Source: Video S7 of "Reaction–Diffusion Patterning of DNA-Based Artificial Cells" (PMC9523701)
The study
The authors build membraneless artificial cells, spherical porous condensates about 10–40 µm across, self-assembled from cholesterol-bearing synthetic DNA junctions. No living cells are filmed. Each condensate carries uniformly distributed single-stranded "base" binding sites. Free DNA "patterning strands" of different lengths, added in excess to the solution, compete for these sites.

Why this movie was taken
It is the test with the most strand types, five added together: p1, p3, p5, p7 and p8, numbered by increasing length (p1 16 nt, p8 40 nt). p1 carries Alexa 594 (red); p5 and p8 both carry Alexa 488 (green), so colour does not tell them apart; p3 and p7 are unlabelled (dark). Unbound strands in solution are too dilute to show. Single-panel confocal field of many condensates; the printed clock runs from 1 min 46 s to 1 h 35 min 38 s, probably counted from strand addition. Scale bar 20 µm.

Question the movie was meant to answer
How are the labelled strands distributed within the condensates, and does this change over time or differ between condensates?

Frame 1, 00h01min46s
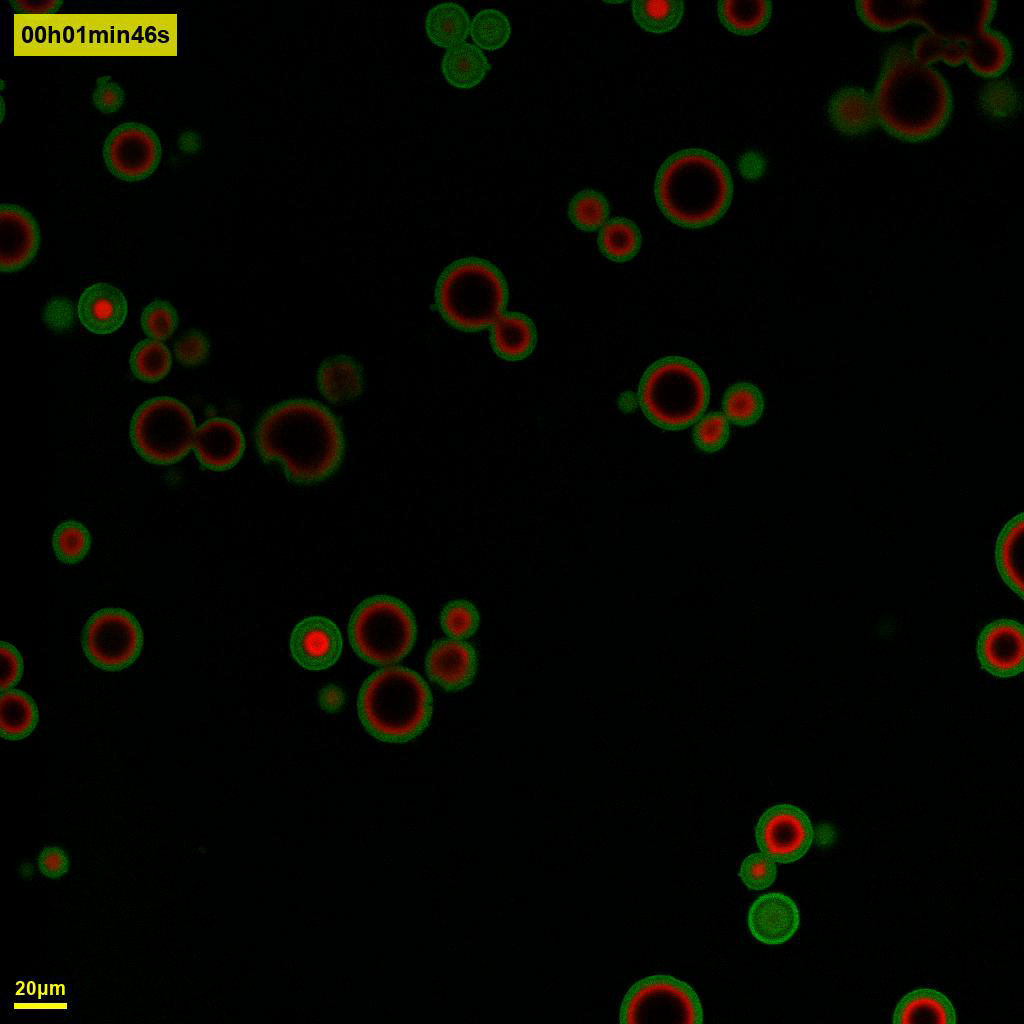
The condensates are porous DNA networks without membranes, so patterning strands can enter anywhere along the surface exposed to solution and bind base sites as they diffuse inward. Short strands should move faster and claim free sites first. Longer strands, which presumably bind more stably, follow and displace them, and a released p1 can rebind deeper or escape. With five strands competing, the movie tests whether this race sorts them into successive layers, and how long those layers last.

Under two minutes in, sorting is well under way. In large condensates, p1 forms a ring just inside a p5/p8 shell, around a dark core that is probably still unoccupied base, although unlabelled p3 or p7 would look the same. In many smaller ones, p1 has already reached the centre. The layers follow the outline even of the notched condensate, and p1 bridges the necks of joined pairs, as expected for entry from exposed surfaces.

Condensates are not synchronized. Some hold p1 only as a compact, bright core inside a p5/p8 shell with faint internal banding, and a few have almost no p1. Similar-sized neighbours differ, so size alone cannot explain this; uneven strand supply or different section heights may contribute.

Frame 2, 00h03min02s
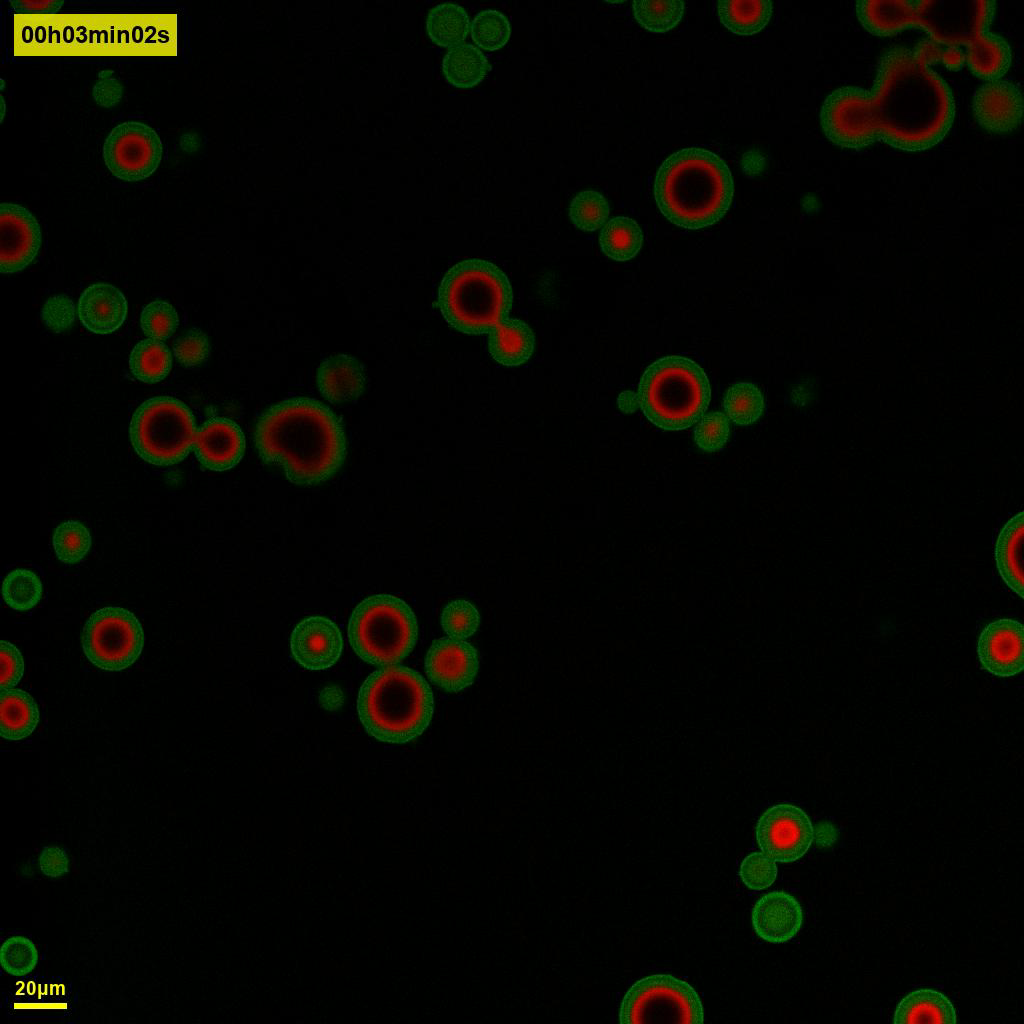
The strand fronts are moving inward, and condensates at different stages now look like snapshots of one sequence. In large condensates the p5/p8 shell has thickened, while p1 has brightened and spread into the dark core. That core was therefore mostly free base, which weakens the p3/p7 alternative for it. In some mid-sized condensates, the p1 ring has closed into a filled centre.

Condensates already holding a p1 core show the next stage: the core shrinks and dims, nearly vanishing in some, as p5/p8 fills in around it. With no free sites left deeper in, displaced p1 probably escapes through the porous network. Bleaching alone cannot explain this, because p1 brightens in larger neighbours.

In the smaller, more advanced condensates the p5/p8 zone itself is splitting into a thin outer rim and an inner band with a darker gap between them; large condensates show only a hint of it. By length, the order would be p8, unlabelled p7, then p5, but the shared dye leaves this as inference.

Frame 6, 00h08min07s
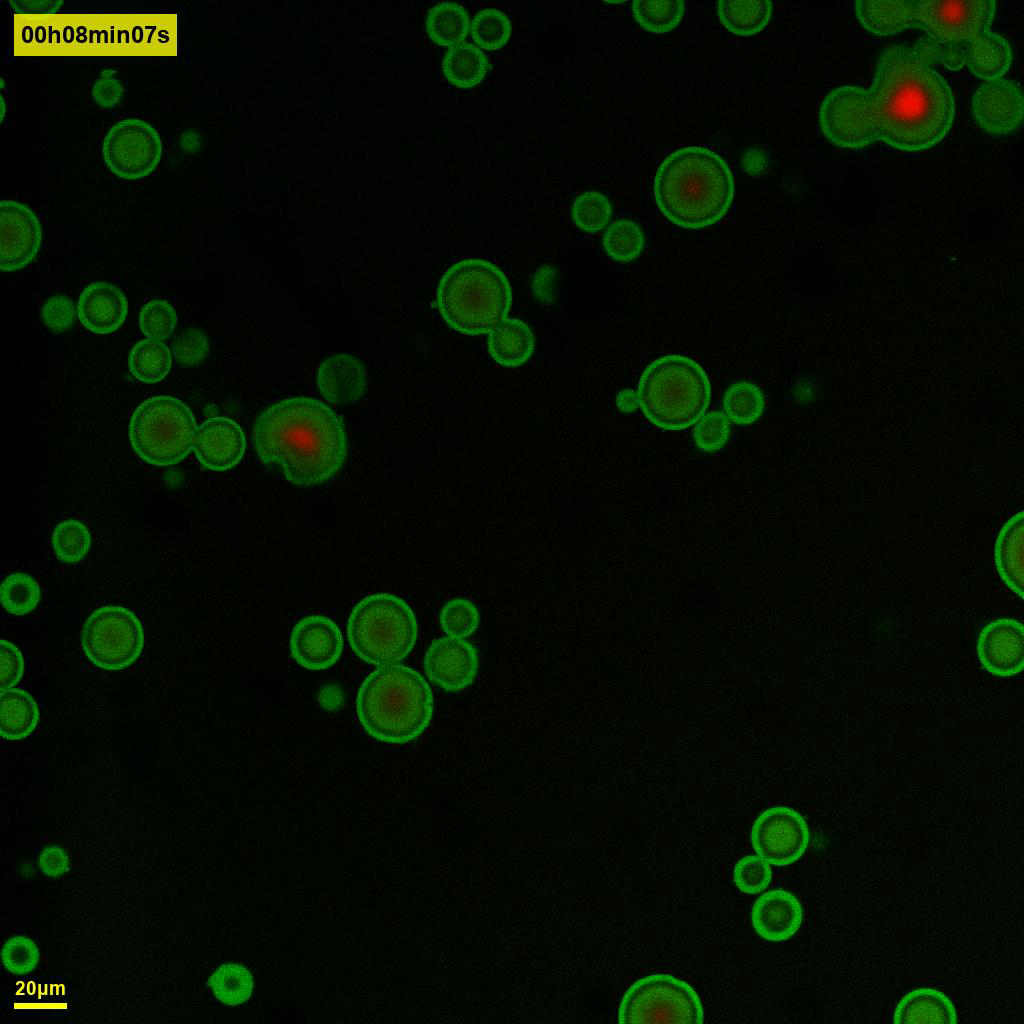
Longer strands have now evicted p1 from most condensates, so its layer was only transient. In large condensates, the p1 ring first closed into a bright, filled core as the last free base was claimed, then shrank to a faint central trace. Small condensates emptied first, as expected if strands must diffuse in and displaced p1 diffuse out. Only the notched condensate and the biggest fused bodies keep a strong p1 core, probably because their diffusion paths are longer. Where two large condensates touch, the p1 core sits 1–1.4 µm off centre toward the contact, as expected if neighbours screen each other from the solution.

Unlabelled p3 probably takes its turn here. Between p1 and the p5-like band, the two labels fall to about 70–80% of full occupancy by 5.5–7 min, whereas they stay near 95% in the study's p1+p8 movie. At 8 min, the centres of several large condensates have lost nearly all p1 but hold only about half the label of the p5-like band. No separate dark ring forms, so p3's share is brief and mixed.

A second round of displacement is under way. The outer rim, presumably p8, is sharper, and a wider dark gap, probably p7, separates it from the p5-like interior. In some small condensates that interior has shrunk to a spot or given way to a dark centre, suggesting that p7 is now displacing p5. Part of the p5/p8 brightening after 7 min is a display or gain step, since background and rims rise together.

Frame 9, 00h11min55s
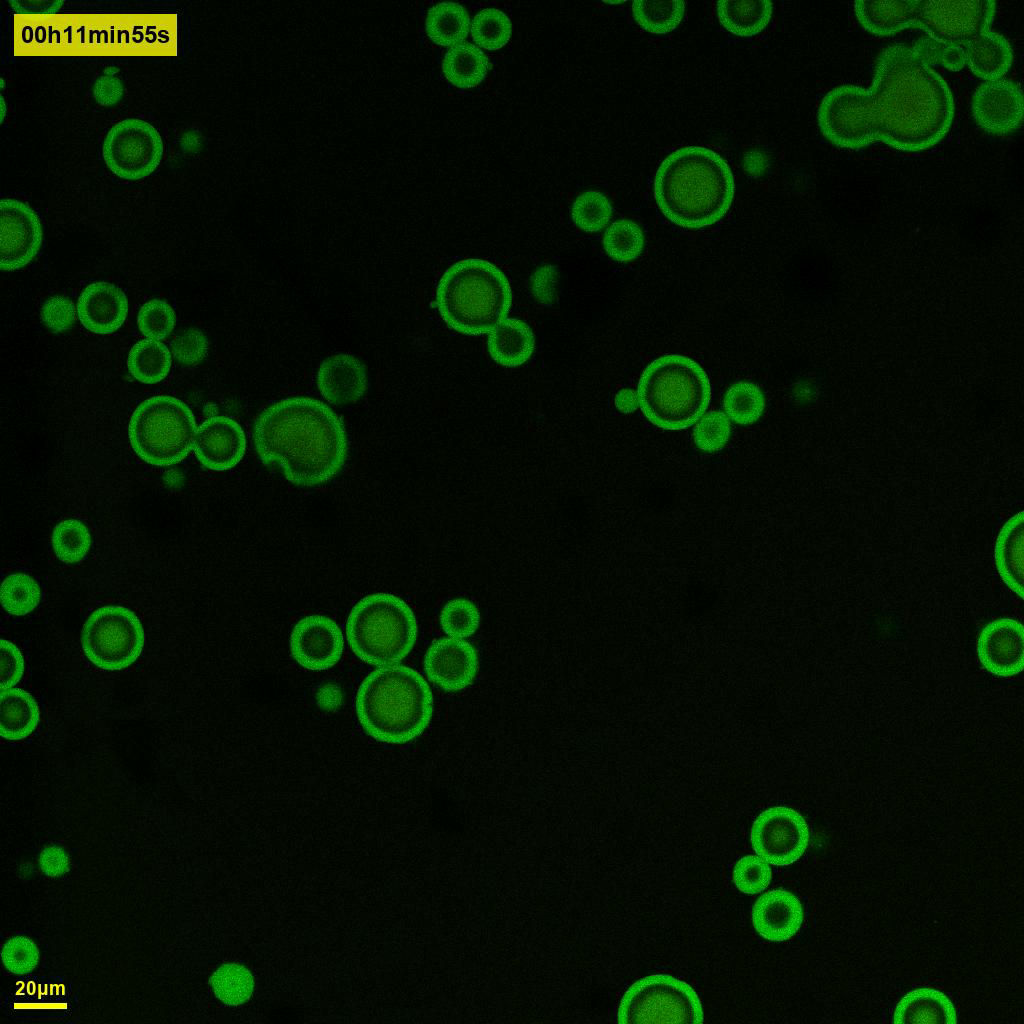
The condensates have finished ejecting p1 and are now mostly sorting the longer strands. Even the notched condensate and the fused bodies, which held bright p1 cores at 8 min, faded sharply by 9.5 min and are clear now. p5 probably took over these interiors: in large condensates the centre rises from about half the brightness of the surrounding p5-like band to equal it, so p5 presumably also removes the last p3 there.

The second front is advancing the same way. The outer rim, presumably p8, thickens and pushes the dark, p7-like layer inward, so large condensates now show a rim, a dark ring and a shrinking p5-like core. In several smaller ones that core has vanished, leaving a dark centre. This centre is probably full of p7 rather than empty, since released p5 would rebind free sites. A few of the smallest have gone further: their dark centre has filled from the rim, suggesting p8 has displaced p7 too.

Condensates of similar size still differ in stage. Of two about 20 µm wide, one has nearly lost its p5-like core while the other, joined to a larger neighbour, keeps a bright one; screening by neighbours may slow its supply.

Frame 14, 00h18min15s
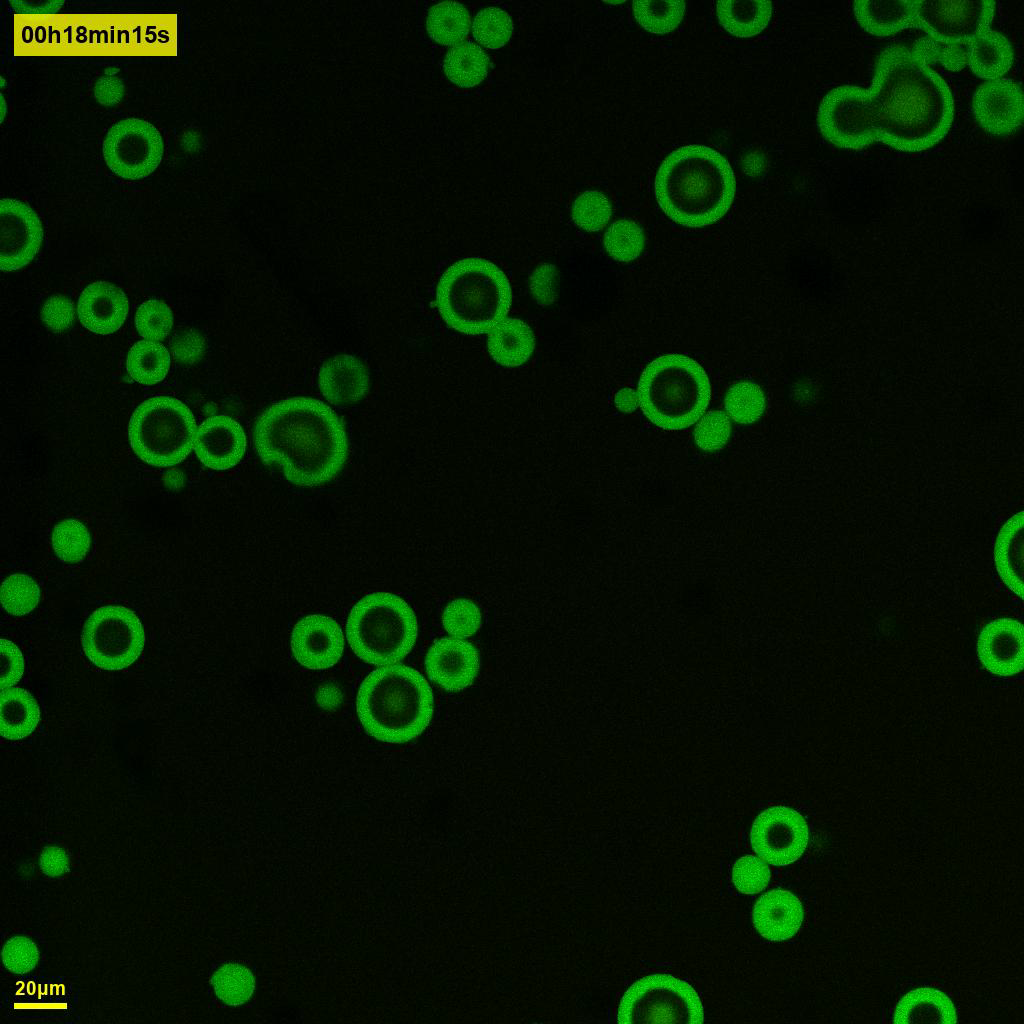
The condensates are repeating with p5 what they did with p1: an unlabelled strand, presumably p7, is evicting it from the interior. In large condensates the p5-like core shrinks first, keeping its brightness until about 15–17 min, and dims only once it is a few micrometres across. That pattern fits a front sweeping inward rather than gradual loss everywhere. By 18 min most keep a central spot at a third to half of the rim's brightness, and the large isolated condensate still has a bright one. In mid-sized condensates the core vanishes, leaving a dark centre. Bleaching does not explain this, since the rims stay bright. The notched condensate lags again. In the large fused body, the smaller lobe has largely cleared while the larger keeps a diffuse core, so local thickness matters even within one connected network.

Behind this, the p8-like rim thickens steadily and narrows the dark zone. Most small condensates that had dark centres are now filled nearly to the middle, so those centres were accessible to labelled strand; that fits p7 occupying them until p8 replaced it. In the isolated condensate the rim advances only about 0.15 µm per minute while the edge of the p5 core retreats at 0.6–0.7, probably because p8 diffuses slowest and has only a small binding advantage over p7.

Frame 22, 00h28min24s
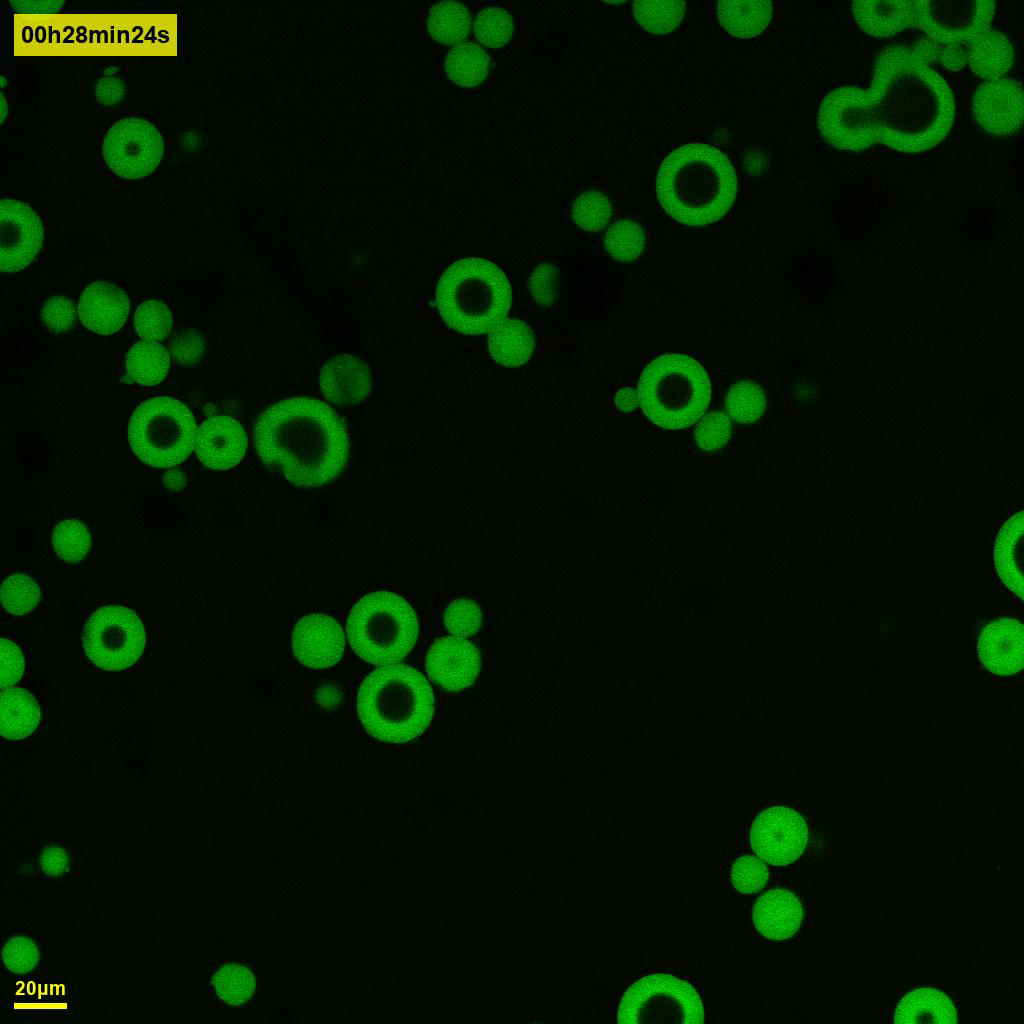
The condensates have finished clearing p5, leaving what is probably a two-strand contest: p8 invading from the surface and p7 retreating toward the centre. The p5-like cores vanish from most large condensates by about 22–24 min and last, by about 26–28 min, from the notched condensate and the fused body's larger lobe. Each now has a single labelled shell around a uniformly dark core. As rims remain bright, p5 was lost to displacement rather than bleaching.

The p8-like front keeps moving inward, thickening shells in large condensates and closing the dark centres of many mid-sized ones, which become almost uniformly labelled. The fused body's smaller lobe keeps only a small dark centre, still linked through the neck to the wide dark core of its larger lobe, so the shorter inward path again runs ahead. Similar-sized condensates still differ: some keep a hole while others have closed. Filled condensates show no further change, consistent with p8, the longest strand, having no competitor to displace it.

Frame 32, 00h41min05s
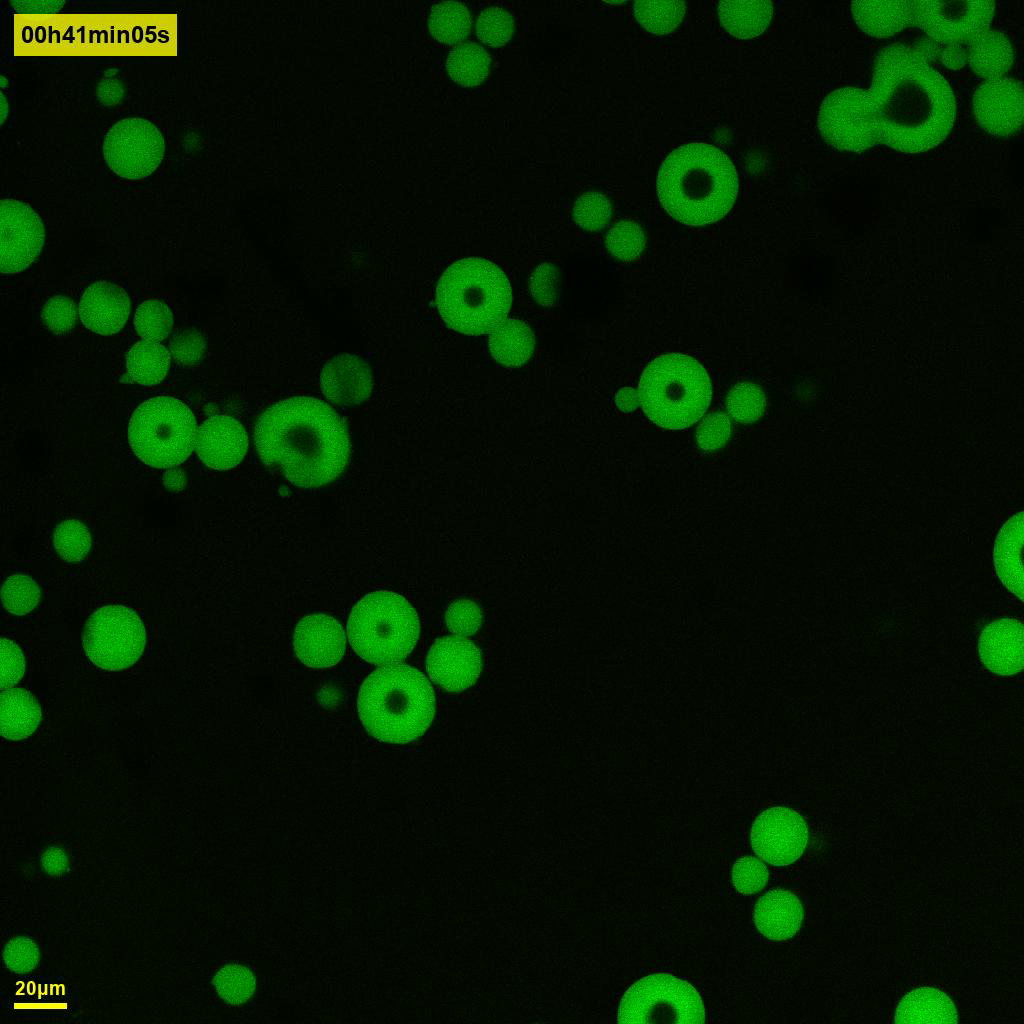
The condensates are continuing the last exchange: p8 advances from the surface and presumably evicts p7 from a shrinking core. In the large condensates, the dark centre narrows from roughly 12–17 µm to 4–11 µm across while the outer size barely changes, so strands are swapping on a fixed network. The front moves inward at 0.2–0.3 µm per minute, slowest around the widest cores and already quickening as cores narrow, despite the longer diffusion path. Each spherical shell nearer the centre holds fewer sites to exchange, which would have this effect.

Mid-sized condensates close first. One beside a large neighbour fills by about 32 min, and an isolated, slightly larger one by about 39–40 min. Only the larger condensates, the notched one and the fused body's larger lobe keep a dark core. The notched core stays lopsided, as expected for entry from an uneven surface.

Condensates already filled stay filled, supporting p8 as the end state. A few dim or half-labelled bodies also hardly change, so their dark parts are probably not advancing fronts.

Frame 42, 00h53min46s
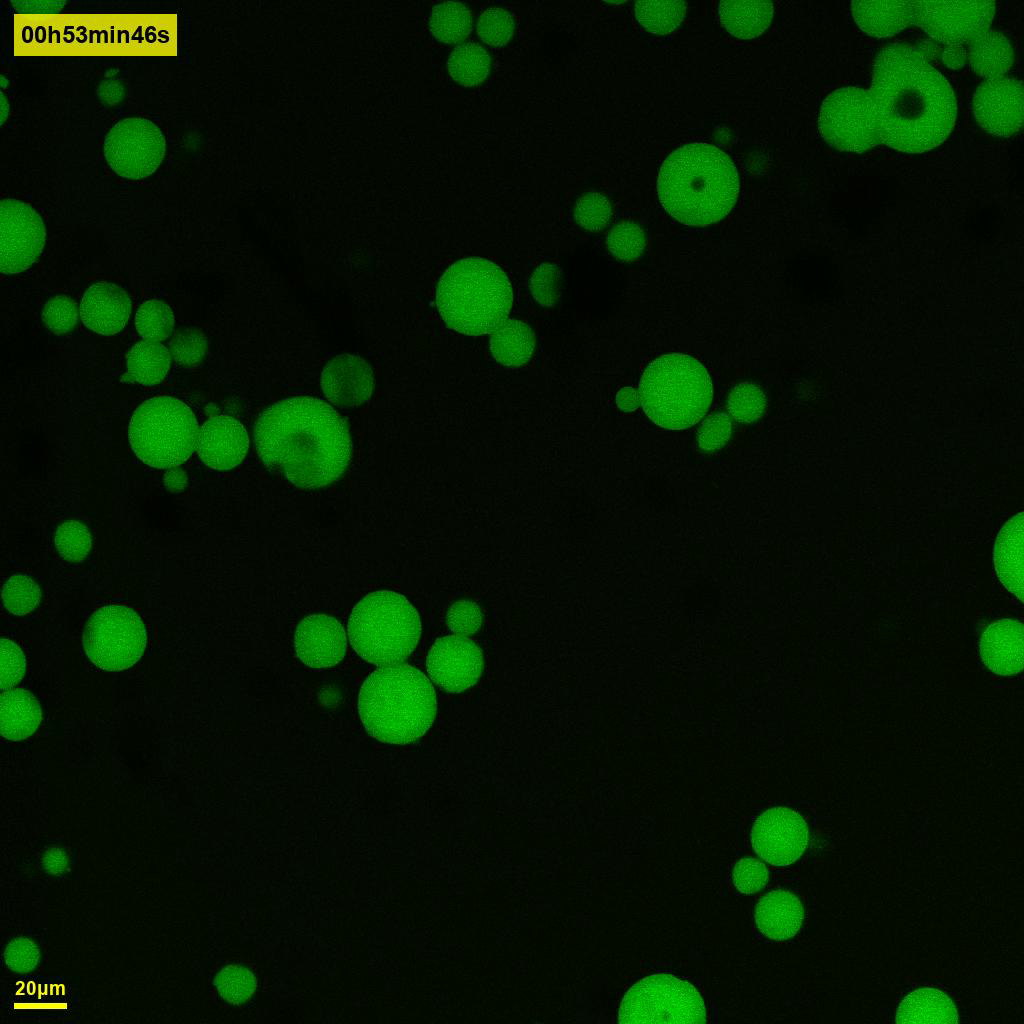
The condensates are finishing the last exchange, with p8 presumably displacing p7 from the centres of all but the slowest bodies. In most large condensates the dark core shrinks to a point and closes between about 44 and 53 min, smallest cores first, leaving uniform label from edge to centre. Outer sizes hold, so strands exchange while the network stays intact.

The front seems to speed up as it converges: cores 7–9 µm across close in roughly 8–10 min (0.4–0.5 µm/min), while the larger isolated condensate's core shrinks from about 12 to 5–6 µm at nearer 0.3 µm/min. This supports the idea that inner shells offer fewer sites, although blur may hide the last remnant early.

The fused body's larger lobe keeps the biggest clear core. The notched condensate's core fades into a diffuse, lopsided patch, perhaps because strands arrive unevenly. Filled condensates stay filled, again fitting p8 as the end state, though the shared dye cannot exclude residual p5.

